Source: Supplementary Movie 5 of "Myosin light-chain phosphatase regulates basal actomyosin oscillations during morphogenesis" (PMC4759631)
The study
The authors film living Drosophila egg chambers, dissected from the adult ovary and cultured, to test how the contractile actin and myosin network at the basal side of the follicle cells is controlled. Follicle cells form a single-layered epithelium around the germline.

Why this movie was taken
It is part of the description of control (not mutant, no drug) stage 10 follicle cells. The egg chamber expresses Lifeact-GFP (green, marks F-actin) and Sqh-mCherry (red, marks the myosin-II regulatory light chain). The caption names both markers, but only green is visible in the sample frames, so this is probably the Lifeact-GFP channel alone. Focus is on the basal surface of the cells. It is a single panel without labels, clock or scale bar. The methods give one z-stack of 11-12 slices (0.42 µm apart) every 30 s for live imaging; the interval is not printed on this file, and its pixel size is not given.

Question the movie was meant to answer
How does the F-actin signal at the basal surface of individual follicle cells behave over time, if it changes at all?

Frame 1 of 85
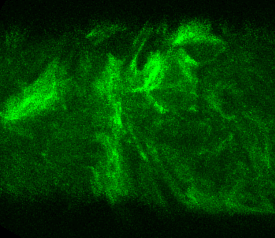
Each follicle cell in this single-layered epithelium presses its basal surface against the basement membrane that wraps the egg chamber. Just inside that surface, actin filaments are bundled into stress-fibre-like cables anchored at integrin adhesions to the matrix. Work on other egg chambers shows that these cables lie mostly around the circumference, and that myosin-II, activated through Rho1 and Rho kinase, pulls on them in pulses lasting minutes. Such contractions are thought to act as a corset, restraining the growing germline so that the egg elongates rather than swelling evenly. Lifeact-GFP reports where F-actin is concentrated, not tension itself; the open question is whether each cell's basal actin holds steady or rises and falls too, and whether neighbours do so together.

At this moment F-actin is very unevenly shared between cells. A few carry dense, streaky bundles, including a wedge-shaped cell toward one end and a chain of cells crossing the chamber, while neighbours show only a faint meshwork or thin fibres. Bundle directions also differ from cell to cell. This patchwork would fit cells caught at different phases of an unsynchronised cycle, but lasting differences between cells, or the curved surface leaving some basal cortices out of focus, could produce it too. One frame cannot separate these.

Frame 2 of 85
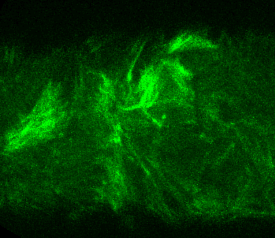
The follicle cells keep their individual actin states over this short interval. The wedge-shaped cell, the densely bundled central cell and the cells above it can all be recognised by the same bundle shapes and directions, so strong and weak cells have not traded places. If the usual 30 s interval applies, this fits basal networks that rebuild over minutes rather than seconds.

The whole epithelium has moved as a sheet, farthest at the wedge cell's end and least at the opposite end. This is probably the cultured chamber swinging or rolling as it settles, not cells migrating: follicle-driven rotation is known to end before stage 10, and neighbours keep their arrangement. The move also changes the focal plane. The crisper filaments in the wedge and central cells, and the weaker signal in the lower part of the chain crossing the chamber, therefore cannot yet be read as actin assembly or loss.

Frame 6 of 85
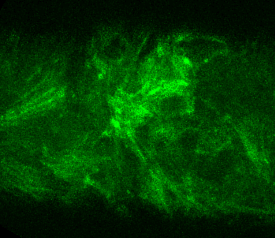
Individual follicle cells are now changing their basal F-actin in different directions, over about 2 min if frames are 30 s apart. The wedge-shaped cell gradually loses its dense meshwork, keeping a few thin parallel cables, while the cell at the chamber's upper edge loses its filling early but keeps a sharp curved border. The lower cell of the chain crossing the chamber also empties, falling to the surrounding level by frame 5. In the central group, the dense bundle weakens as a strong oblique band forms just below it, and the neighbour on the wedge cell's side fills progressively with actin. Fainter networks also emerge in cells along the lower flank.

Opposite changes in adjoining cells, with crisp fibres or borders still visible, are hard to explain by focus alone and favour real, unsynchronised remodelling. The lower-flank gain is less certain, because the sheet is still shifting and could be rolling those cells into focus. Probably filaments assemble and bundle in some cells while disassembling in others; myosin, its regulators and tension are not visible here. No cell has yet completed a rise and fall, so this is not evidence of a repeating cycle.

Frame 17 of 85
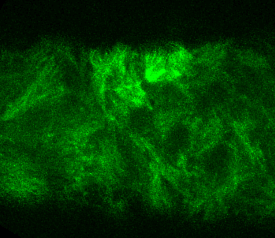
Individual follicle cells now complete rises and falls of basal F-actin, the first evidence here that the network is repeatedly built and dismantled. The wedge-shaped cell, earlier reduced to thin cables, refills with dense parallel bundles to a peak near frame 13, then thins again by frame 17. The central neighbour that had been filling stays strong to frame 8, fades through frames 10–13, and recovers by frame 17, as does the cell above it. The lower cell of the chain, emptied earlier, fills near frames 10–11, dims by 16 and begins to return at 17.

The wedge cell peaks while these central cells are at their low, so neighbours are out of phase and a whole-sheet focus change cannot explain the pattern, although continued rolling still distorts individual intensities. The bright upper cell behaves differently: it gains actin and stays strong, increasingly concentrated toward its lower border.

At 30 s per frame, these swings take several minutes, resembling known basal myosin pulses. Probably assembly and bundling alternate with disassembly. In other chambers Rho1 stays steady through such pulses while Rho kinase rises about a minute before myosin (PMC5865161), so a kinase–phosphatase cycle is a likelier driver than pulses of Rho1. One or two rounds do not establish a regular period.

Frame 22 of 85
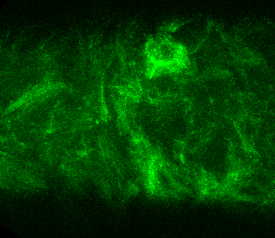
The central follicle cells dismantle the basal actin they had just rebuilt, completing a second rise and fall. The neighbour on the wedge cell's side and the cell above it fade steadily from frame 17 to 21, until mainly a thin cable remains along one side. It is probably a lasting actomyosin bundle of the basal cortex rather than plain border actin, since the myosin recording of this same chamber shows the cable strongly marked. Over the same frames, the cell below them condenses its loose oblique fibres into a thick band, while the lower cell of the chain and its lower-flank neighbours toward the wedge end strengthen around frames 18–19 and then fade.

These opposite, staggered changes support cell-by-cell control. Signal in the central neighbour was strong near frames 8 and 17, about 4.5 min apart at 30 s per frame, but two peaks still do not establish a period. The bright upper cell keeps much of its actin throughout, so not every cell cycles alike.

At frame 22 the chamber abruptly tilts or rolls, exposing more upper flank. The upper cell's new hollow centre may therefore reflect a deeper section through its cortex rather than actin loss, and the wedge cell's compact arc needs the same caution.

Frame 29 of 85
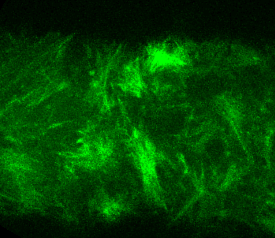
Basal F-actin now passes through another staggered round of building and dismantling. The wedge-shaped cell packs its cables densely by frames 23–24, then thins to a few parallel fibres. That peak comes about 11 frames after its last one, or 5.5 min at 30 s per frame. Its central neighbour starts with only a thin cable, fills at frames 24–25, draws into a narrow band at 26–28 and thins by 29, a third rise after those near 8 and 17. Recurrence at roughly similar intervals strengthens the case for oscillation, though timing is loose.

The cell below this neighbour is nearly empty at frame 25 but filled with meshwork by 27, and has spiky, fibre-like edges by 29. It is probably the lower cell of the early chain, which filled near 10–11 and 18–19, so this round comes about 9 frames, or 4.5 min, after the last. Such rapid filling probably combines new filament assembly with gathering of existing ones. The adjacent thick band also tightens, perhaps through myosin pulling.

The chamber rolls back at frame 23, yet the upper cell's hollow persists before gradually closing, so it was probably not only a deeper section. New lower-edge signal may just be rolling into focus.

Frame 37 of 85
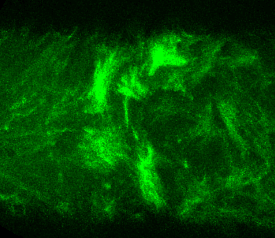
Follicle cells go through another unsynchronised round of basal actin turnover, with looser timing than before. The cell below the central neighbour loses its spiky meshwork after frame 30, keeps only sparse fibres at 33–34, then refills with a diffuse network by 36–37, about 5 min after its last filling at 30 s per frame. The wedge-shaped cell refills only modestly around frame 34, near when its earlier spacing would predict, so amplitude varies between rounds. A lower-flank cell at the wedge end fills and empties between frames 29 and 33.

The central neighbour gathers a strong oblique band by frame 32, fades through 34–36, and is dense again at 37. That is a shorter gap than its earlier peaks, so its rhythm is irregular; the jump at 37 is abrupt enough that tilting may contribute.

Beside it, a compact cell peaks at 33–34 while that neighbour fades, and a thin cable beneath sharpens and straightens. The cable runs out of the compact cell's dense centre like a stalk and carries myosin in the companion recording of this chamber, so it is probably a tensed basal bundle of that cell rather than border actin. The bright upper cell still keeps its actin, while the thick band dims and partly recovers.

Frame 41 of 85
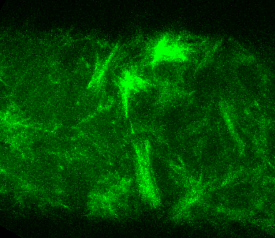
The central follicle cells break down the basal actin they had rebuilt at frame 37, while neighbours assemble theirs. The cell below the central neighbour keeps its diffuse network through frame 38, then loses most of it by 39–40, about a minute at 30 s per frame. The central neighbour thins more gradually, from its lower end upward, leaving a few straight parallel cables. Probably loose meshwork turns over quickly while bundled, adhesion-anchored filaments last longer. Because its dense actin persisted through frame 38, tilting alone is unlikely to explain the earlier jump.

The compact cell loosens into separate fibres at 38–39, then fills by 41 as the central neighbour empties, again out of phase. Actin also thickens along the top of the cable beneath it. New meshwork appears in a lower-flank cell and at the wedge end around 40–41, though rolling may contribute. The thick band persists as parallel fibres, and the upper cell dims before brightening at 41, so its actin is long-lasting but not constant.

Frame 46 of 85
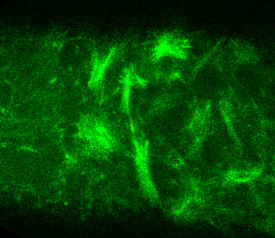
Follicle cells run another staggered round of basal actin assembly and loss, and one now repeats with fairly even spacing. The cell below the central neighbour stays nearly empty through frame 43, then fills from a faint haze at 44 to a dense meshwork at 46. Earlier fillings came near 10–11, 18–19, 27–28 and 37–38, so its rounds are 4–5 min apart at 30 s per frame, the best support yet for an oscillation. The central neighbour refills to a peak at 43–44, then thins back to a few converging cables. These lasting cables probably serve as a scaffold around which short-lived meshwork assembles. The wedge-shaped cell, due to refill about now, does not; it may have stopped cycling or left the focal plane.

The compact cell loses its broad network as actin thickens along the cable beneath it, which could be bundling, local assembly or both. Meshworks at the wedge end and lower flank fade by 43–44, while cells on the opposite side gain a patch and a tight band. The upper cell and thick band stay nearly in place, so focus alone cannot explain these opposite changes.

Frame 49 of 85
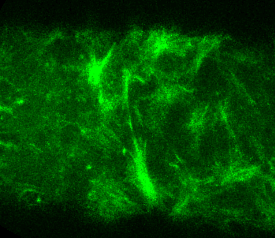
The cell below the central neighbour dismantles its actin again, ending another round. Its meshwork is still dense at frame 47, draws toward the edge next to the central neighbour at 48, and is mostly gone by 49, leaving a small patch between the two cells. That is about a minute at 30 s per frame, as fast as its loss at 39–40. Shrinkage toward one edge could be contraction, or disassembly starting at the far side. Meanwhile the central neighbour's converging cables fill into a compact, bright focus, probably by gathering filaments as well as assembling new ones. This comes only 5–6 frames after its last peak, so its rhythm remains irregular.

Across the cable, the compact cell's added actin thins away while the cable itself persists, supporting the idea of a stable scaffold with short-lived actin around it. The thick band concentrates toward its lower end, and the upper cell becomes more diffuse. A lower-flank cell gains meshwork from frame 47, but slightly more flank is visible on both sides, so a deeper focal plane may contribute there.

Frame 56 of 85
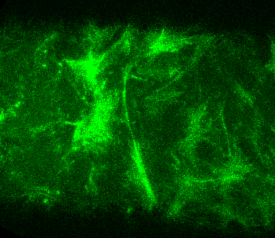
The cell below the central neighbour fills with basal actin yet again, strengthening the case for a cell-level oscillation. It is nearly empty through frame 53, shows a diffuse haze at 54, and is dense by 55–56. With earlier fillings near 10–11, 18–19, 27–28, 37–38 and 46–47, the spacing stays at roughly 4–5 min if frames are 30 s apart.

The central neighbour thins from frame 51 to a bare fork of cables by 53–54, then refills around that same fork into a spiky star, directly supporting the idea that lasting cables scaffold short-lived meshwork. Both cells are dense at 56, so these neighbours are not locked in opposite phase; probably each runs its own cycle at its own pace.

The compact cell refills around the cable's upper end at 50–51, about 10 frames after its last filling at 41, and is stripped back to the thin strand by 56; an adjoining oblique patch also peaks and fades. The thick band narrows, and the lower-flank meshwork beside it is lost by 53. The upper cell compacts, then loosens, keeping its actin.

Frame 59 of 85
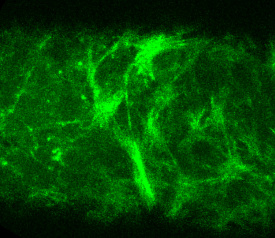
The cell below the central neighbour now draws its basal actin together rather than simply losing it. Its broad meshwork retreats from the lower edge at frame 57, compacts toward the cable by 58 and shrinks to a smaller, still-bright patch by 59. Inward pulling by myosin would fit, and the companion recording of this same chamber shows myosin condensing into the same patch and staying strong to 59; disassembly that starts at the far edge could still contribute. Part of the network survives here, so its loss is less complete than in earlier rounds.

The central neighbour's spiky star is stripped back within about a minute, at 30 s per frame, to the curved fork that it filled around, again consistent with a longer-lived scaffold. Meanwhile actin builds across the cable as a hazy band that sharpens by 59, and the thick band broadens. The upper cell brightens, then extends ragged fibres toward the cable's top. New haze on the lower flank may partly reflect rolling, but these opposite changes do not.

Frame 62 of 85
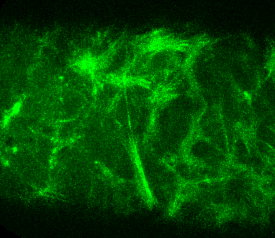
The central neighbour rebuilds its basal actin around the surviving fork: thin at frame 60, hazy at 61, a dense focus with radiating fibres at 62. After fillings near 31, 38, 44, 49 and 56, the gaps are 5–7 frames, roughly 3 min at 30 s per frame. I earlier called this rhythm irregular; since about frame 31 it looks like a fairly steady cycle, faster than that of the cell below. That cell meanwhile finishes emptying, leaving a few oblique fibres by 62.

A new band assembles across the cable's upper end at 60, peaks at 61 and narrows into parallel fibres at 62. This is probably the compact cell refilling, about 10 frames after it last did so at 51. The band spans both sides of the cable because the cable lies within that cell, as a lasting bundle, and is not its border. The upper cell loses its lower prongs as actin regathers along its outer edge, probably redistributing rather than only disassembling. A compact bundle also appears at the wedge end by 61. The thick band loses its splayed top but persists, as longer-lived bundles would.

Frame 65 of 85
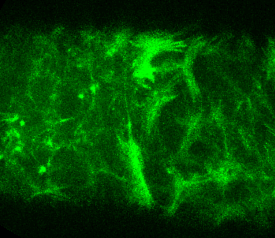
The central neighbour dismantles its basal actin within about a minute at 30 s per frame: the dense focus dims at frame 63 and is gone by 64, leaving a strand with a shrinking knot by 65. Here the fork itself erodes, so my scaffold is longer-lived than the meshwork but not permanent. The cell below stays nearly empty, although its next filling would be due about now.

The upper cell does the reverse. Actin extends from its outer edge down the side facing the cable at frame 64, then concentrates at the lower end by 65, while the band across the cable disappears. Its outer edge stays dense throughout, favouring new assembly over simple transfer. The thick band also broadens into a fan, and lower-flank meshwork grows.

At the wedge end, the compact bundle breaks into clumps and then scattered puncta. These may be filament remnants retained at adhesions or aggregates left by contraction; Lifeact cannot distinguish them.

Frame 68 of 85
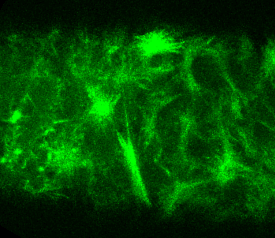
The cell below the central neighbour refills, later than before. Its site is empty through frame 65, a small knot lies nearby at 66, a hazy star appears at 67, and a dense focus with short radiating fibres fills in by 68. The star forms exactly where this cell drew its actin together at 57–59, so it is probably the same cell, 12 frames after its last filling: about 6 min at 30 s per frame, against 4–5 min earlier. The central neighbour, due about now on its faster cycle, stays nearly empty, so that rhythm has weakened or stopped. No obvious fork precedes the star; remnants or adhesions too faint to see may seed assembly. A separate lower-flank cell toward the wedge end begins to fill with diffuse meshwork at 68.

The upper cell loses its dense lower lobe between 66 and 68 while its outer edge condenses into a spiky mass, probably combining local disassembly with gathering or new assembly. The thick band tightens from a fan into parallel cables, and lower-flank actin gathers into a star. Extra upper-flank bundles at 66 come with a brief roll that reverses by 67, so they are not assembly.

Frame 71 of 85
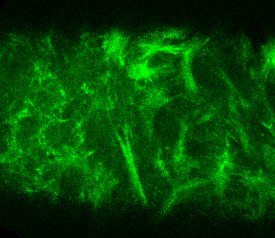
The upper cell now dismantles the dense basal actin it had kept in some form throughout. Its spiky mass is still strong at frame 69, then thins by 70–71 to a few parallel cables, about a minute at 30 s per frame. Over the same time a compact focus condenses at its lower end, from haze at 70. Its actin is therefore not a permanent store, as I had implied, but turns over in shifting places, with bundled fibres again outlasting meshwork.

The star in the cell below the central neighbour dims at 69 and is only haze by 70–71, its usual quick loss. The compact cell refills weakly near 69, about 8 frames after its last peak at 61. The lower-flank cell toward the wedge end peaks at 69, then contracts or disassembles, leaving a curved rim of actin, probably at cell edges, around a cleared area.

The thick band slims to separate cables, while new meshwork fills an upper-flank cell beside the upper cell and a lower-flank cell. The sheet barely moves, so these opposite changes are probably local actin remodelling. At the wedge end, the bright clump disperses by 70, so it was not a stable aggregate.

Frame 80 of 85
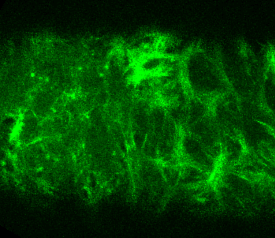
The thick band, which had strengthened and weakened from a high level every few minutes without emptying, is now largely dismantled. Its slim cables thicken at their lower end by frames 73–74, actin fills their length at 75 and concentrates at the upper end by 77, and by 79–80 only fine fibres remain. Probably assembly and bundling shift along existing cables before most filaments disassemble, though sliding toward the upper end is possible. It therefore cycles much as its neighbours do, but usually keeps more actin between pulses.

The upper cell recovers to a dense arch by 73, loses its lower lobe by 75, and rebuilds it by 79–80. That is about 3 min between peaks at 30 s per frame, so it can cycle quickly. The patch just below it fades and returns similarly, so some neighbours may briefly coincide. The compact cell refills briefly at 76, 7 frames after its last pulse.

Meanwhile the lower-flank star spreads radiating fibres at 77–79, then condenses into an oblique bundle at 80, as myosin pulling could produce. These opposite changes remain local, not a focus shift.

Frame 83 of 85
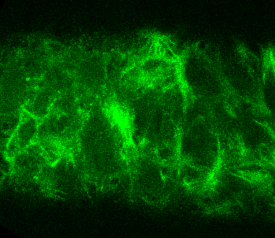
A central follicle cell rebuilds dense basal actin just as the upper cell dismantles its own. A rounded haze appears at frame 81 above the fine fibres that probably remain from the thick band. It lengthens toward them at 82 and meets them in a compact oblique bundle by 83, about 1.5 min at 30 s per frame. The haze begins close to where the cell below the central neighbour formed its star at 68, and in the companion myosin recording it is a body separate from the thick band. It is therefore probably that cell's next filling, 14–15 frames or about 7 min later, so its rhythm has slowed further. Assembly seems to start as loose meshwork, then align with nearby fibres, perhaps under myosin pulling.

The upper cell stays dense through 81, then drops quickly to a diffuse web with fine filaments. A strip along one side strengthens to 81–82 and stays bright; it is probably an adjoining cell, also separate in myosin, so it need not receive actin from the upper cell. The lower-flank bundle thins toward a curved cable.

At one end of the chamber, another compact bundle gives way to a polygonal network and nearby meshwork; a deeper section through cell borders may contribute there.

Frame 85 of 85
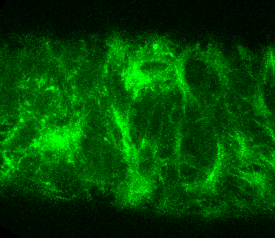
The oblique bundle in the central cell sheds its surrounding meshwork as actin builds beyond its lower end. The rounded upper mass narrows at frame 84 to a straight cable by 85, while haze appears below at 84 and thickens into a patch on the lower flank. The patch stands where the thick band's lower end last peaked at 73–74, so it is probably that cell's next pulse, about 11–12 frames later; sliding is less likely, since the cable stays in place.

The upper cell, a diffuse web at 83, regathers dense actin by 85 on the side away from the adjoining strip, which thins. Toward one end, meshwork condenses into a compact focus while the polygonal outlines fade, partly perhaps through a focus change.

Across the movie, about 42 min at 30 s per frame, basal F-actin repeatedly rises and falls within individual cells, in several at roughly 3–5 min intervals that later lengthen or fade, without sheet-wide synchrony. A Rho-kinase and myosin-phosphatase cycle, known to pulse basal myosin in other chambers (PMC5865161), probably underlies this, but these regulators are not visible here.

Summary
Follicle cells repeatedly build and dismantle the basal F-actin that lies against the basement membrane. In other work, this network and myosin-II squeeze the chamber in pulses and help it elongate. Over 85 frames (about 42 min if frames are 30 s apart), Lifeact-GFP shows individual cells filling with meshwork or bundles, then thinning to a few cables or almost nothing. The cell below the central neighbour peaks near 10, 19, 28, 38, 47 and 56 (4–5 min apart), then more slowly at 68 and about 83. The compact cell peaks every 7–10 frames throughout. The central neighbour speeds up to about 3 min between frames 31 and 62, then stays nearly empty. The wedge-shaped cell peaks near 3, 13, 24 and weakly 34, then no longer refills. The upper cell and thick band also rise and fall but keep more actin between pulses; the band is largely dismantled by 79–80. In other chambers basal myosin pulses come from a Rho-kinase and myosin-phosphatase cycle while Rho1 stays steady (PMC5865161); these regulators are not visible here.

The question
The movie answers this clearly in kind, but only partly in detail. Basal F-actin is not steady: it rises and falls repeatedly within single cells, and the sheet is not synchronised. The best evidence is the cell below the central neighbour, nearly empty around frames 25, 34, 42, 52 and 64 and at least doubled in signal at the first four peaks between, and the compact cell's nine peaks. Opposite changes in adjoining cells argue against focus as the whole cause. Intervals of roughly 3–5 min, lengthening to 6–7 min late in one cell, rest on a presumed frame interval, unmarked cell borders and a rolling chamber. This movie alone cannot say whether myosin rises with actin; the companion recording of the same chamber shows that it does, cell by cell, to within about one frame.

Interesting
Dense meshwork often refills around cables that outlast it, as in the central neighbour at frames 53–56 and the compact cell around its long cable at 50 and 60–61. Adhesion-anchored filaments may seed reassembly. I am moderately sure, because the fork later eroded. Photobleaching Lifeact or labelled actin, with an integrin or talin marker, would compare turnover.

Adjacent cells are staggered, not independent in any obvious way. The compact cell peaks 3–6 frames before the cell below the central neighbour in six successive rounds, then the two drift apart, while the central neighbour runs faster. Similar intrinsic periods or mechanical coupling could explain this. I am unsure which; a membrane marker and a Rho-kinase reporter, followed in many cells, would test it.

At the wedge end, broad pulses give way to puncta: bright puncta rise from about 5 per frame in the first 20 frames to about 25 in the last 15, and the wedge cell stops refilling after 34. Compact, spiky foci also become prominent elsewhere (49, 68). This could reflect stronger contraction, weaker adhesion, developmental progress, a focus change or stress in culture. I am unsure; comparing freshly fixed chambers with cultured ones, and varying light dose, would help.

